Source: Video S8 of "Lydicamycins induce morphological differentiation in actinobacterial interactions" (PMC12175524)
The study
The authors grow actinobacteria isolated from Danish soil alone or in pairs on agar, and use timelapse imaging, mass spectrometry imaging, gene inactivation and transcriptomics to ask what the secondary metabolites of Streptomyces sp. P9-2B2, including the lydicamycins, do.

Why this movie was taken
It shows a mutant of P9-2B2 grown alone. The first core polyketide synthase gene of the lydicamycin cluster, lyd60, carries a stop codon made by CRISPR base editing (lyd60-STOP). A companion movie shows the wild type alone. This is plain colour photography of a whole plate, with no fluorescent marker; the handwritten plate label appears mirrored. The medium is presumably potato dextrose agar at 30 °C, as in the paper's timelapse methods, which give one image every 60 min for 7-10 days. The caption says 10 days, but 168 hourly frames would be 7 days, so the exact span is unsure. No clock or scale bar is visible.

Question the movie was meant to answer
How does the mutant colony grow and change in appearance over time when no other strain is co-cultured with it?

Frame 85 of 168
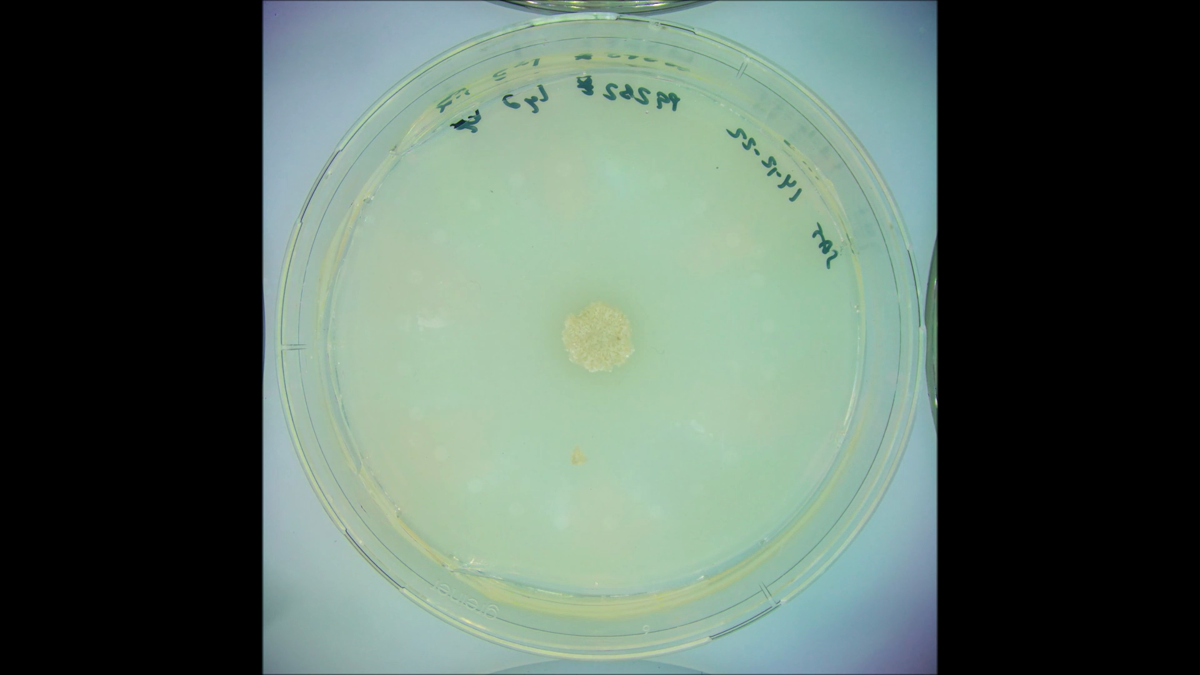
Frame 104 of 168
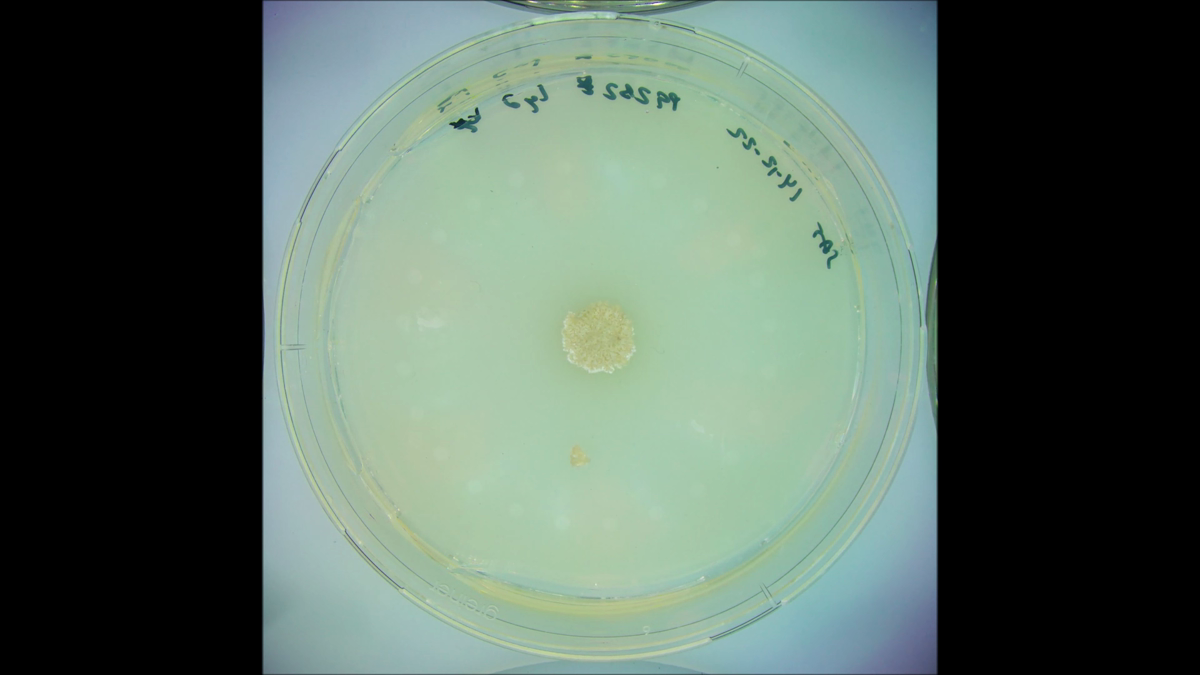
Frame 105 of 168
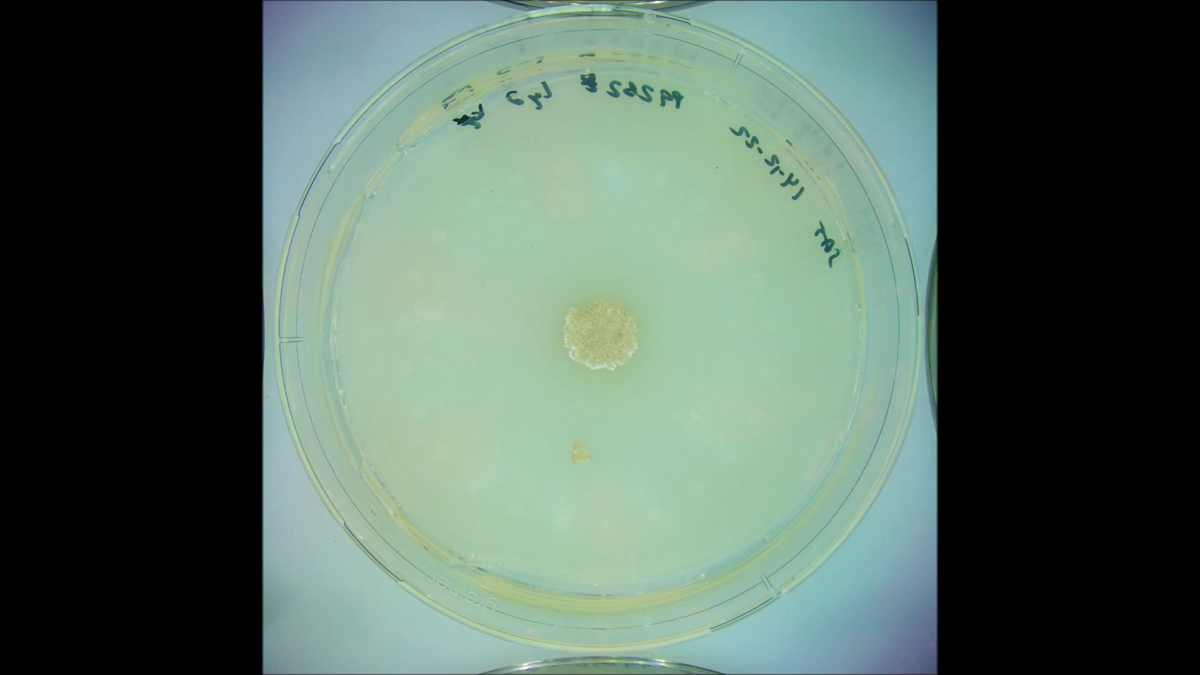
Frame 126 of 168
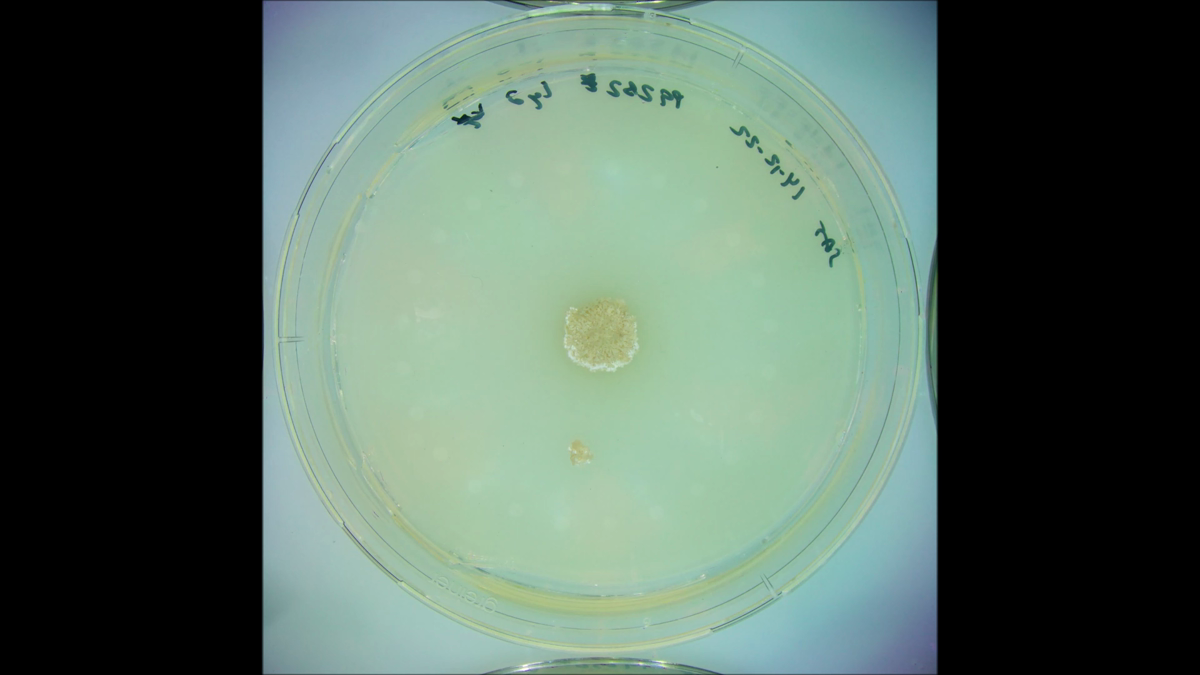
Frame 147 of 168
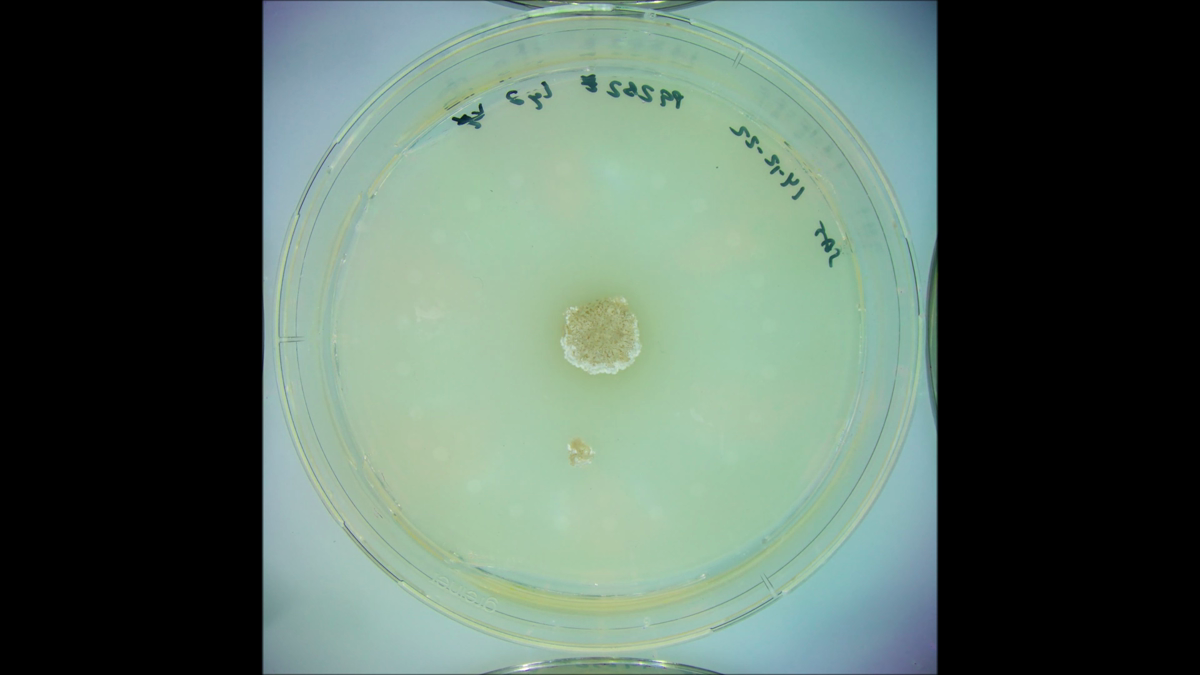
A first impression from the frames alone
Aerial-looking growth starts at the rim and reaches the interior late, the reverse of the wild-type order. Seen: bright points appear on the marginal lobes by about frames 74-86 and fuse into a white tufted border by about 91-104. The interior, which is the oldest mycelium, stays tan until it greys after about frame 147. Notes on the companion wild-type movie describe whitening from the centre outward. Knowledge: in streptomycetes older mycelium usually raises aerial hyphae first. Inference: without lydicamycins the old mat may lack something needed for erection (surface activity, signalling or nutrient recycling from lysing hyphae), while fresh rim hyphae can bypass the need. Alternatives are the thinner inoculum, an off-target base edit, or better oxygen and nutrients at the rim.

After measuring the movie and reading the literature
One mutant colony turned white at its edge first
One of two filmed colonies of a soil Streptomyces that cannot make lydicamycin grew white fuzz first on its outer lobes and left its middle uncovered for the whole movie, but the other mutant colony whitened first in a central patch, so edge-first order is not shown to be a property of the mutant.

First, the limits. The rim-first order is seen in 1 of 2 mutant colonies. The tests that would tie it to lydicamycin (matched density, complementation or a second clone, added compound, microscopy) cannot be run on these files.

What is seen in Video S8 is real. The lyd60-STOP colony grows as a wrinkled tan mat; bright points appear on marginal lobes at frames 74-86 and join into a border. Clearly white rim pixels rise from 0 at frame 74 to 15 at 92, 68 at 104 and 1,364 at 168; the inner disc has none in any of 18 sampled frames. The border is lopsided, with the image-top side bare until about frame 147. The interior greys after about frame 140-147 without whitening, so the claim that aerial growth reaches it late is not shown. A satellite colony ends with a white margin and tan centre, though some first spots lie inside it.

Wild type differs in 6 of 6 colonies in four movies: the interior becomes densely white, before or almost together with the rim. In S7 whitening starts at mid-radius at frame 27 and reaches the outer ring by 34; the others give half-rise times inside equal to or a few frames before the edge, one of them by picture only. A small S2 spot, the nearest thing to a thin inoculum, whitened from centre (51) to edge (59), although its margin looked paler earlier and its density is unknown. S7 starts as a dense spot and S8 almost invisible, so density stays a serious rival.

The repeat went against the strict claim. In S6 the mutant, identified by Fig 5B, has a white central patch from about frame 24, beside an inoculum clump, and pale speckle elsewhere; its lobes whiten late (half-rise 91 to 130). What 2 of 2 mutant colonies share is the lack of dense interior cover and late white lobes.

The paper reports the delay, day 4 against day 1 hour 13, but not where whitening starts. Fig 4B shows wild type on ISP2, with low lydicamycin, having a bare interior and pale edge, so a similar look arises without the mutation. The nearest independent paper opened, PMC8262882, shows centre-outward development in S. coelicolor and an outer ring when gradients are disturbed.

My inference is late, poor aerial cover, with the order varying between colonies. A specific need of old mycelium for lydicamycin is possible but unlikely on this evidence.

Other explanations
1. Thinner or later-started inoculum (about 0.25). For: S7 wild type is already a dense 58-px spot at frame 1, S8 almost invisible, despite the stated standard 10^5 CFU/mL, 10 uL. Against: an unusually small wild-type spot (S2 top) has half-rise 51 at centre, 54 in the middle, 59 at edge, and became wholly white. But before that, at about frames 40-52, its margin already looked paler than its middle, and its spore number is unknown, so it is not a clean test.
2. Off-target edit or clone effect (about 0.1). For: no complementation or second clone reported; Sanger check of the edited site only. No direct test.
3. Old mycelium specifically needs lydicamycin to raise aerial hyphae (about 0.08). For: 0 white interior pixels in S8. Against: early white centre in S6, although beside a dark inoculum clump; the paper places production at days 4-5 with or after aerial growth, so wild-type whitening may precede detectable lydicamycin.
4. Glare or illumination (about 0.02). For: bottom-led asymmetry. Against: features stay on fixed lobes and widen for 80 frames.

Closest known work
PMC12175524 (source; opened): same plate, same delay; spatial order not described.
PMC8262882 (opened, passages), the nearest independent paper: in S. coelicolor colonies antibiotic and aerial-hypha (bldN) reporters spread outward from the centre; disturbing gradients below the colony gives bldN expression in a ring outside the central zone. Same: centre-outward norm, shift to an outer ring when conditions change. Differs: species, reporters, environmental cause, no lydicamycin, and no visible aerial hyphae in the disturbed case.
Abstracts only, not opened: PMC7760128 (prodiginines postpone sporulation in S. coelicolor; own metabolite, opposite sign); PMC1249576 (ordered development of S. antibioticus mycelium); PMC5650626 (mtrA mutant, delayed or absent aerial mycelium).
Left as new: one lyd60-STOP colony whitening at its lobes first with an interior that never whitens. Not found in three title-and-abstract searches, which is a limited search.

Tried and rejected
Glare, lighting and plate shift as the whole cause: rejected, since fixed features grow before and after the 104/105 step. Automatic segmentation failed in S6 and S7 because pigment spreads into the agar and S6 has low contrast; those white fractions were discarded for fixed-centre radial kymographs. Absolute thresholds in the dark-background movies (S1, S2, S5) catch plain growth and pale margins (S5 r 28-34 crosses at frame 19, before r 0-10 at 31), so half-rise was used; taken alone that threshold would have misread S5 as outer-first. S7 half-rise is 65 at r 4-12 and 75 at r 46-54: the first reflects the crack at the centre, the second later outward growth. The early bright rim in S1 is a thick or curled margin present before whitening. Several crops clipped colonies.

